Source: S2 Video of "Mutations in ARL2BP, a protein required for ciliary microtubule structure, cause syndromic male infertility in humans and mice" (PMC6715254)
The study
ARL2BP is a protein found at the connecting cilium of photoreceptors and previously linked to the eye disease retinitis pigmentosa. The authors study patients carrying ARL2BP mutations and mice lacking the gene (Arl2bp knockout), and examine several ciliated or flagellated cell types, including sperm.

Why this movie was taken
It is the knockout half of a pair made by live imaging of mouse sperm; S1 Video is the wild-type counterpart. One panel, greyscale, apparently transmitted light with no fluorescent marker. The caption says only that these are Arl2bp knockout murine sperm. For other experiments, sperm were released from minced epididymis and, for knockouts, the whole volume of liquid was collected; whether this sample was prepared the same way is not stated. The round objects in the field are not identified by the paper. 149 frames, 696 by 520 pixels; frame interval, duration and scale are not given, and no clock or scale bar is visible in the two frames checked.

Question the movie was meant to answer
What is the motility of sperm from Arl2bp knockout mice?

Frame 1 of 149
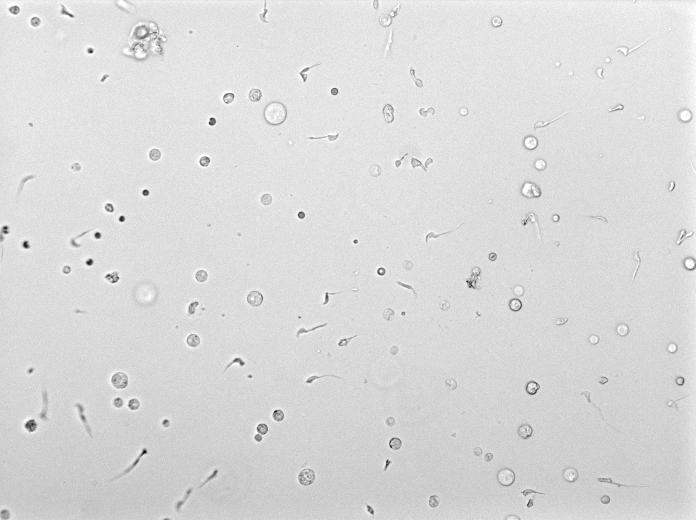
Mouse sperm swim with a flagellum built on a 9+2 axoneme, whose dynein motors slide neighbouring microtubule doublets to send bends down the tail. Mitochondria wrap the midpiece, outer dense fibres and a fibrous sheath stiffen the shaft, and a normal tail is roughly a dozen or more times longer than the hooked head. Spermatids assemble all this in the testis, and sperm gain the ability to swim in the epididymis. ARL2BP binds the small GTPases ARL2 and ARL3 and sits at the photoreceptor connecting cilium, so the knockout asks whether sperm also need it to make a working tail.

These sperm already look badly built. Most heads carry a stubby, thick or kinked tail only a few head-lengths long, several are little more than a misshapen head, and only a few trail a longer thin filament, though out-of-focus tails may look shorter than they are. That pattern suggests failed flagellar assembly or breakage rather than simply an idle motor. Round bodies of mixed size outnumber the sperm, roughly three to two, whereas only a handful are obvious among the long-tailed sperm of the wild-type counterpart. They are probably shed immature germ cells, residual bodies or cytoplasmic droplets, which would fit disrupted spermiogenesis, although a difference in how the two samples were collected could also enrich them. One still frame cannot show motility; later frames must reveal whether any tail beats.

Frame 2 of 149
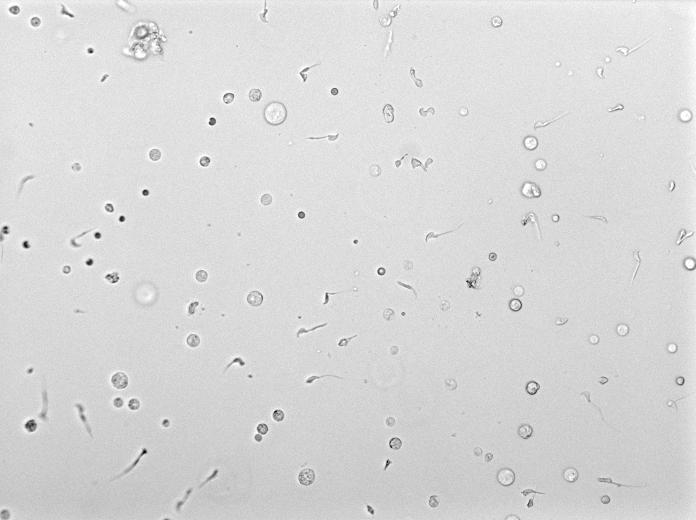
No sperm swims over this single frame step. Heads and tails keep their positions and bends, including the short-tailed cells near the round bodies and those trailing a longer filament. Any differences along the faintest tail tips are too small to separate from frame-to-frame flicker.

One step is already informative beside the wild-type counterpart, a movie with the same number of frames: there the tails change shape between every pair of neighbouring frames, swimmers shift, and even sperm tethered in clumps lash. If the two movies share a frame interval, which is not stated, a normal beat would show here at once. The stillness therefore fits tails that cannot generate bends, probably because the axoneme is incomplete or broken, although a slow beat or a rare twitch could still be missed in one step. The round bodies also stay put to the eye, so there is no detectable flow that could be mistaken for swimming.

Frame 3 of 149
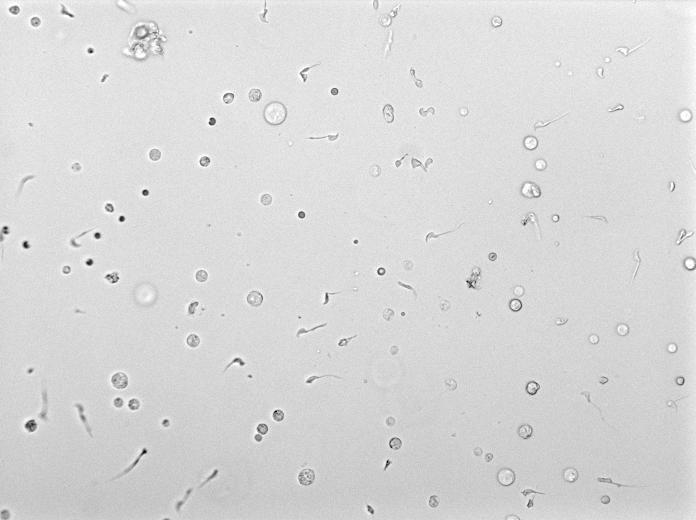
The sperm remain immotile over this second step: none advances, and neither heads nor clearly visible tails change orientation or bend. The heads add a useful check, because a beating flagellum pushes back on its own head and makes it rock, even when the far end of the tail is too faint to follow. Here the hooked or misshapen heads hold their angles, including the cell with the longer filament beside the debris clump and the sharply kinked one near it. Slight differences at their thin tail tips are within flicker and do not show a beat.

A head stuck to the glass would not rock, but a working tail could still lash from it, so adhesion alone would not explain still tails. Stillness across both steps therefore leans slightly further toward flagella that make no bends, though the unknown frame interval still leaves room for slow or occasional twitches.

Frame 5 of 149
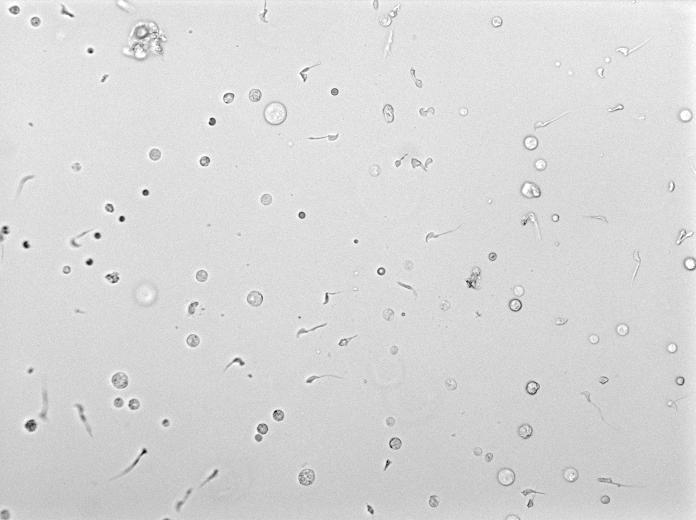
The sperm still show no swimming or sustained beat. Heads keep their places and angles, and the kinked tail beside the debris-laden head and the short shafts nearby hold the same bends through the interval. The thin tail end of the longer-tailed sperm near mid-field looks slightly different, but the difference is too small and faint to call a twitch.

The repeated stillness makes one alternative less likely. A regular beat can look frozen if each frame catches it at the same phase, but separate sperm rarely share one frequency, so strobing should not freeze all of them at once. Time is also passing: several of the smallest loose bodies have already shifted by a few tenths of a pixel, several times the wander of the best-anchored sperm heads, as expected of Brownian motion in a fluid medium. Other specks stay fixed and may be stuck to the glass or be dirt in the optics. Non-beating flagella therefore remain the best reading, but stillness alone cannot separate a missing or disordered axoneme from intact tails lacking ATP, or from dead cells.

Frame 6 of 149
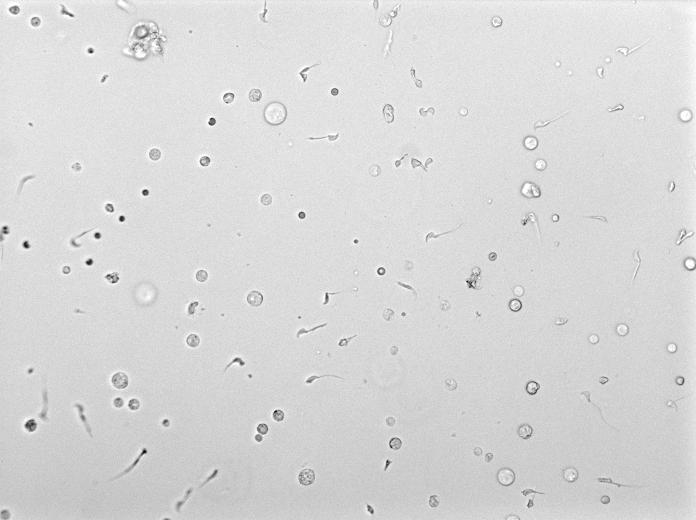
The sperm still neither swim nor beat over this step. The most telling cell is the one trailing a long, thin filament among the round bodies. It has far more tail than its stubby neighbours, yet its head keeps its angle and the filament keeps the same shallow curve, with only its faintest tip uncertain. Shortness alone therefore probably does not explain the stillness, since even a sperm with enough shaft to show a bend makes none here.

In other mouse and human mutants, flagella of near-normal length can be paralysed when dynein arms or the central pair are missing, so length is a poor guide to whether the axoneme inside works. A similar internal defect is possible here, but transmitted light cannot resolve it, and energy loss or cell death would look the same. The slight tail-tip difference noted earlier in the mid-field sperm has not grown into a bend, which supports reading it as flicker.

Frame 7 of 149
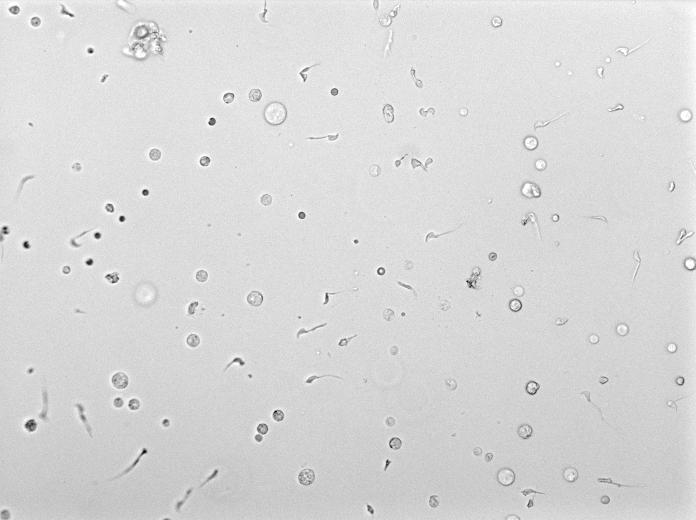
The sperm again neither swim nor beat. The most useful cell this time is the hooked sperm lying among the small dark round bodies, whose tail tip ends close to one of them. Its head keeps its angle, its shaft keeps the same line, and the neighbouring bodies hold their spacing.

A beating flagellum drags fluid back and forth around it, so a loose body this close should jiggle even if the tail itself were too blurred to follow. No such stirring shows: the neighbours are loose enough to tremble by Brownian motion, but per frame they move only about as much as similar bodies lying far from any tail, a small fraction of a pixel. That adds modest, indirect support for a flagellum that produces no force, with the reservation that one step could still miss an occasional movement. Nothing here separates a faulty axoneme from lack of ATP or cell death.

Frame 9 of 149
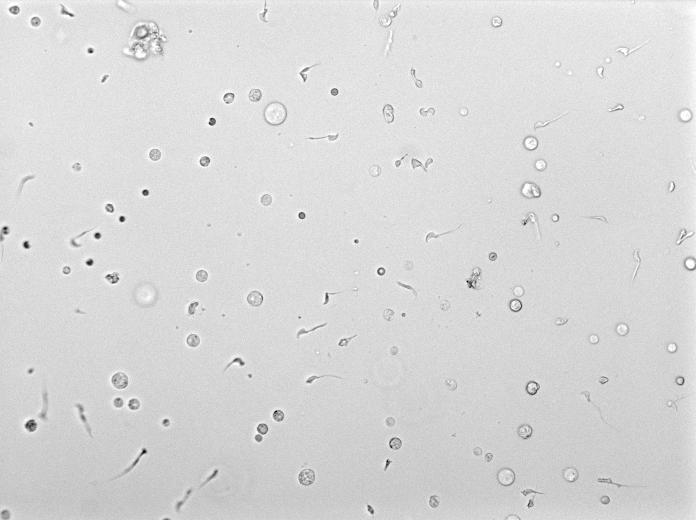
The sperm still neither swim nor beat, and they show no sign of rolling either. In other work, free-swimming mouse sperm often turn about their long axis, so the flat, hooked head alternates between broad and edge-on views and its contrast flickers. Here the heads keep the same outline and contrast, including the hooked sperm among the small dark bodies and the blurred, curved sperm nearby. The blurred cells also stay equally blurred, so they are not moving detectably toward or away from the focal plane.

This extends the earlier evidence from sideways movement to rotation and depth, and still fits flagella that generate no effective force. Slight differences along the hooked sperm's thin tail are no larger than flicker. Cells stuck to the glass could not roll, however, and the elapsed time is unknown, so the cause of the immobility remains open.

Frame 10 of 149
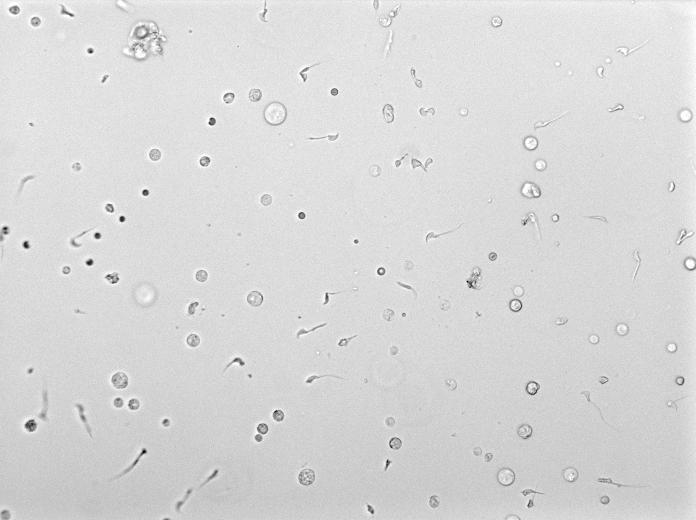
The sperm still do not swim, and no tail can be credited with a bend. The mid-field hooked sperm with the longer tail is the one that invites a second look: its faint tip seemed blurred and almost forked in the last frame and now runs on as a single upward curve, while its head and the shaft near it hold still.

A real twitch would mean that some dynein still slides doublets in the thin end, too weakly to send a bend along the tail and push the head. The evidence is against it. The forked look also came and went over the preceding frames with no swing from side to side, and the faint tips of the kinked sperm near the top and the long-filament sperm also look slightly more complete now, so uneven rendering of the faintest filaments explains all three. The tip therefore gives no sign of active sliding, and the stubby neighbours show no bending either.

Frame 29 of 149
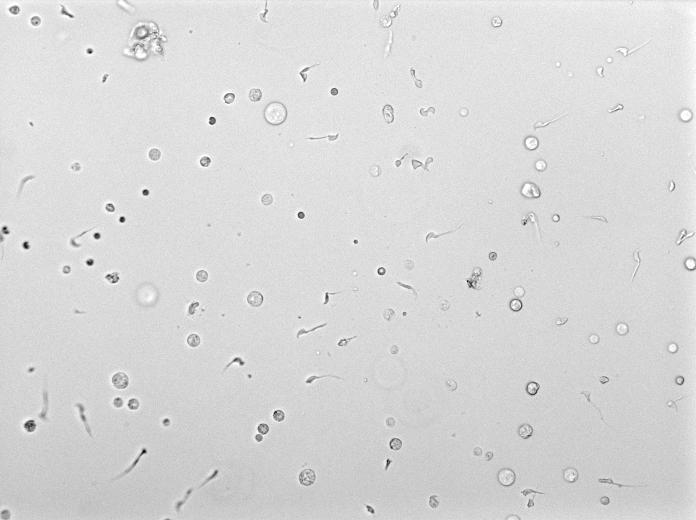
The sperm still neither swim nor beat over this much longer interval, and time has now clearly passed. The large blurred round body, out of the focal plane and so probably suspended, has crept slightly sideways, while several smaller bodies have shifted by barely detectable amounts. This unequal creep probably reflects Brownian motion or a faint current rather than stirring by tails.

That weakens the idea that earlier stillness came only from too short a recording. Most hooked heads, kinked shafts and long filaments keep their places and bends, and the best-anchored heads have not moved at all. A few short, loose cells have turned, most clearly a small angular cell in the cluster of misshapen cells at upper mid-field, by about 25 degrees. None swings back and forth, so these are probably passive rotations and not strokes of a tail. The mid-field hooked sperm also keeps the same tail curve. With no visible bending at either long or stubby tails, the flagella look paralysed, but the cause, whether axonemal defect, lack of ATP or death, remains unresolved.

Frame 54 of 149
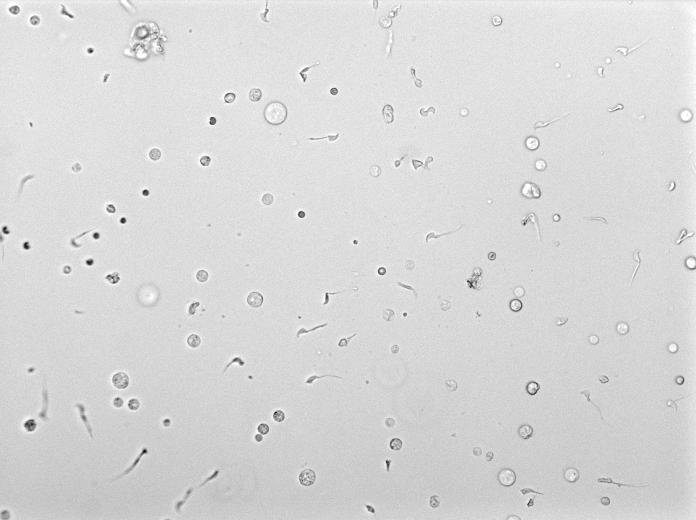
The sperm remain immotile as a population: after another long stretch, none has swum away, none has swum in, and the same short, kinked and longer-tailed cells lie where they were with the same bends. One short wedge-shaped cell has turned by nearly 20 degrees in place, slowly and without a stroke. In other work, even poor sperm samples usually mix dead cells with some that twitch or circle. Finding no active minority among dozens here suggests a defect shared by nearly all the cells, which fits failed flagellar assembly in the testis better than scattered cell death. Sperm in the wild-type counterpart swim and lash vigorously, but poor handling or ATP loss in this particular sample could still stop all of its cells.

The far end of the long filament among the round bodies is now harder to follow, but its head and nearer shaft hold their line, so this is probably a slight focus change rather than a bend. Small loose bodies have shifted by about a pixel while anchored sperm have not moved, so the shifts come from Brownian motion or weak flow in the fluid and not from the stage.

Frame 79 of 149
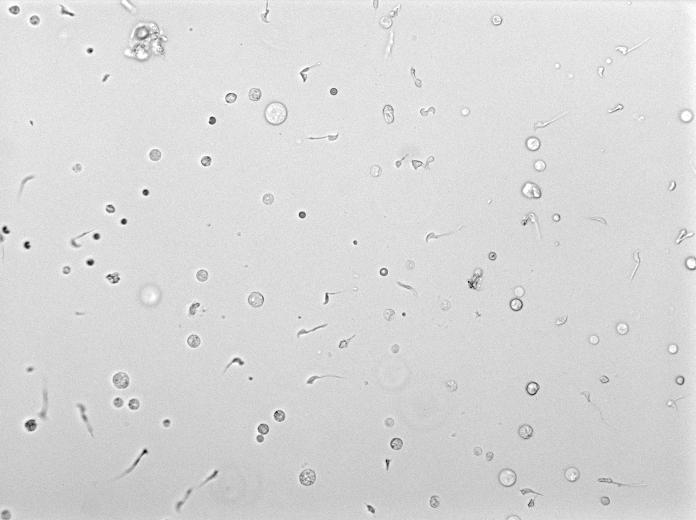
The sperm remain immotile, and the field is still the same set of cells. Hooked heads and kinked or stubby shafts, including those in the corner with the blurred tails, keep their bends. Meanwhile the out-of-focus round body has crept a little further, and small bodies have shifted by up to about a pixel and a half, not all in the same direction. Their wandering is Brownian motion with a weak drift added. It also means the fluid is not gelled, so a thick medium is unlikely to be what holds the tails still.

Several sperm stay put to a small fraction of a pixel while loose bodies wander, so they are probably stuck to the glass, and their fixed heads say less than their unbending tails. Others are loose enough to shift or turn slightly, yet they too make no stroke. One thin-tailed sperm seems to show slightly more of its faint far end, with no change at its head; a filament this faint comes and goes with focus and noise, so some tails are probably longer than they look. The cause of the paralysis remains unresolved.

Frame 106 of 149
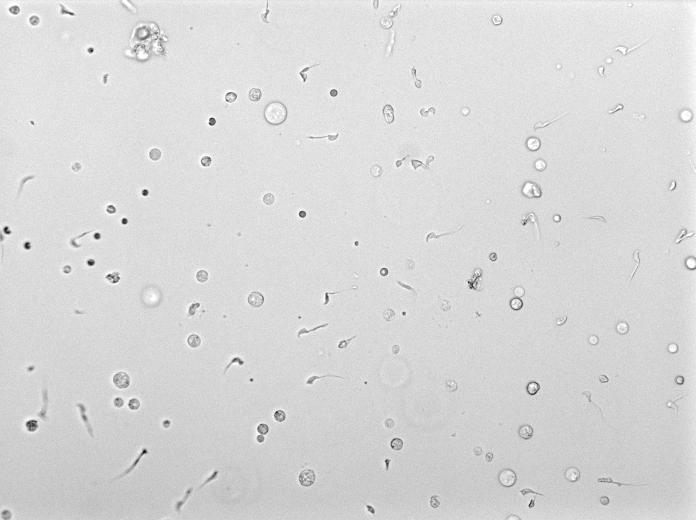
The sperm still do not swim or sustain a beat, while the loosely held cells go on turning slowly. The small misshapen cell below the large debris clump, which wandered back toward its original angle earlier, now lies nearly 30 degrees round, one short sperm in the upper middle has rotated slightly, and an angular cell in the nearby cluster has turned by about ten degrees. The turning is irregular, with no repeating stroke, so it is probably passive rotation by Brownian motion or weak flow, not dynein-driven bending. These cells cannot be firmly stuck to the glass, so adhesion alone does not explain why they fail to swim.

One kinked mid-field sperm shows a thin extension well beyond its apparently stubby shaft, while its head holds still. The extension is clear in this frame and faint in the next, but it has been there all along at the limit of visibility, so nothing has newly moved or come into focus. Some of these cells have therefore built a thin distal flagellum that does not visibly beat. Most other shafts keep their bends, and the cause of the paralysis remains unresolved.

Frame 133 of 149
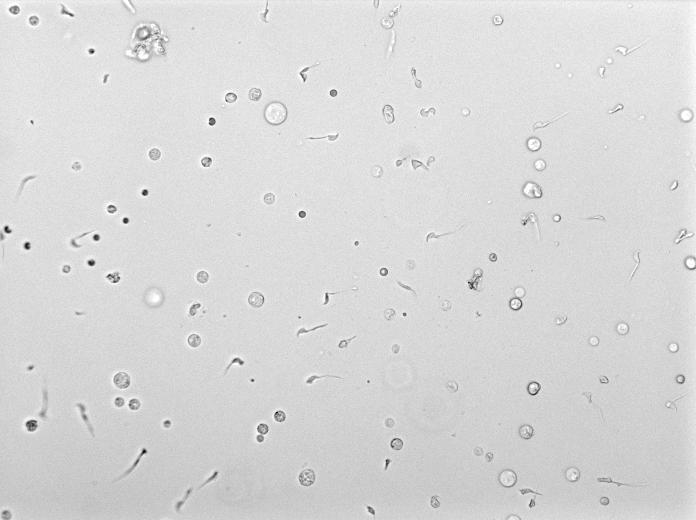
The sperm stay immotile to near the end of the movie. Hooked and kinked cells keep essentially the same places and bends, with no beat between neighbouring frames, so no late recovery or intermittent burst of activity appears. The long filament among the round bodies is the exception in appearance: its nearer shaft has grown fainter and its far half can hardly be followed. The change is gradual and its head has hardly moved, so the cell has probably tilted or sunk slowly out of focus, not bent its tail.

What does move is carried passively. The blurred round body has crept furthest, continuing in the direction it has kept throughout, while small in-focus bodies have shifted by up to about a pixel and a half. Two processes fit together: Brownian motion scatters the loose bodies, and a weak current adds a common drift. The blurred body probably lies farther from the glass, where flow is faster. A small cell right of the debris-laden sperm has changed its outline slightly, probably by tumbling, and the wedge-shaped cell has turned part of the way back.

Drift and thermal jostling move loose cells, but no tail visibly answers with a bend. That fits paralysed flagella, without separating axonemal failure from ATP loss or death.

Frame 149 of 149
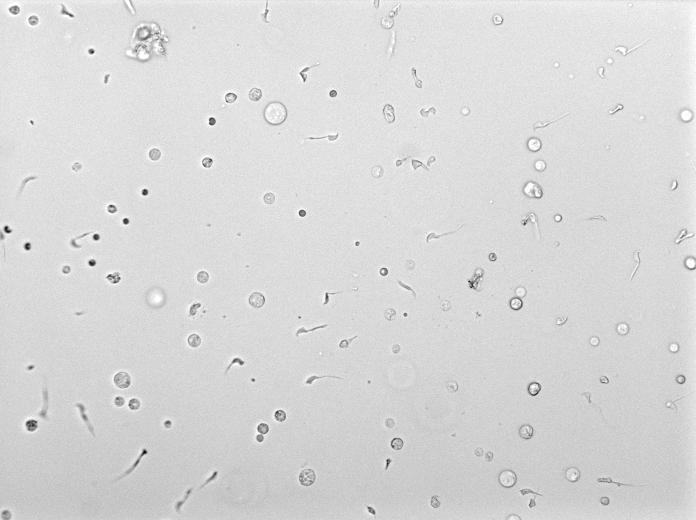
The sperm end the movie as they began, with no visible swimming or sustained beating: hooked heads and kinked shafts keep their places and bends. The blurred round body creeps a little further in the same direction, consistent with a weak current, while the faint ring-like body barely shifts. The kinked mid-field sperm's thin extension is faint again while its head stays still, which is within the frame-to-frame variation of so thin a filament and is no sign of movement.

The movie's answer is therefore that these knockout sperm are effectively immotile, in sharp contrast to the lashing long tails of the wild-type counterpart, and many also have malformed heads and tails. Together these point to a fault in building the flagellum during spermiogenesis. In other work, sperm from a man lacking ARL2BP had disorganised doublets and no central pair, and ARL2BP is described as stabilising doublet microtubules in photoreceptors [PMC13504459]. ARL2 itself takes part with tubulin cofactors in making tubulin dimers [PMC4574351], so one guess is that loss of ARL2BP weakens microtubule supply or stability in the growing axoneme. The movie shows none of this directly. Matched handling would test for damage, viability and ATP assays would test for death or energy loss, and electron microscopy would show whether the axoneme is intact.

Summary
A mouse sperm swims when axonemal dyneins slide microtubule doublets and send bends down its flagellum. These knockout sperm do not swim. From frame 1 many have misshapen heads, and most have short, thick or kinked visible tails; only a few show longer filaments. Tails show no rhythmic sideways movement at any point, and the population ends essentially where it began. In the wild-type counterpart, long tails lash and cells shift between every pair of neighbouring frames.

The changes are passive. Small loose bodies spread by Brownian motion from the first frames, several anchored sperm stay fixed to a fraction of a pixel, and a weak drift carries the blurred, probably suspended body about nine pixels. A few loose cells turn slowly and irregularly, already by frame 29. The kymograph crosses a small dark body, not a tail; its slow wander and darkening fit a body drifting into the sampled line.

The kinked mid-field sperm's thin extension is present throughout and only varies in visibility from frame to frame. The long filament among the round bodies fades gradually late in the movie, probably because the cell tilts out of focus.

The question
The knockout sperm are effectively immotile: no sperm swims forward and no tail beats. The movie answers this clearly for swimming, best shown by frames 1, 79 and 149, where the same cells keep nearly the same places and bends while loose bodies wander. For beating it is nearly as clear in the tails that can be followed, where a rhythmic swing of about a pixel would have stood out; weaker or faster movements, or movements in the faintest tips, could be missed. The frame interval is not given and may differ from the wild-type movie's. If the small dark bodies are about 5 micrometres across, their Brownian spread suggests very roughly a hundredth to a tenth of a second per frame, so some seconds in all. The movie does not show the cause. Malformed cells favour faulty flagellar assembly, but death, ATP loss or handling could also stop sperm, and one field cannot give a motility percentage.

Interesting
1. Several of the sperm that do not swim are not stuck. Some loose cells turn by 15 to 40 degrees over the movie, as thermal motion or weak flow would turn them, so adhesion does not explain their immobility. Confidence is moderate to high that the turning is passive, because it wanders and never repeats as a stroke. Tracking alongside killed sperm in the same chamber would test it.

2. Some sperm with longer filaments are as still as stubby ones, so a short tail alone probably does not explain the paralysis. They may lack working axonemal machinery; in other work, sperm from a man without ARL2BP had disorganised doublets and no central pair [PMC13504459]. Confidence is high that they do not visibly swim, low about the cause in this sample. Electron microscopy, viability staining and ATP-reactivated demembranated sperm would separate axonemal failure from death or energy loss.

3. Round bodies outnumber the sperm, roughly three to two, and vary in size, whereas few are obvious in the wild-type movie. They may be prematurely shed germ cells, residual bodies or cytoplasmic droplets, suggesting wider trouble in spermiogenesis; in other work, mice lacking the central-pair protein SPAG17 also have few, immotile sperm and cell debris in the epididymis [PMC5979577]. Confidence is low to moderate, because mincing could release other cells and the two samples may have been collected differently. DNA, acrosome and germ-cell markers, testis histology and matched wild-type counts would identify them.

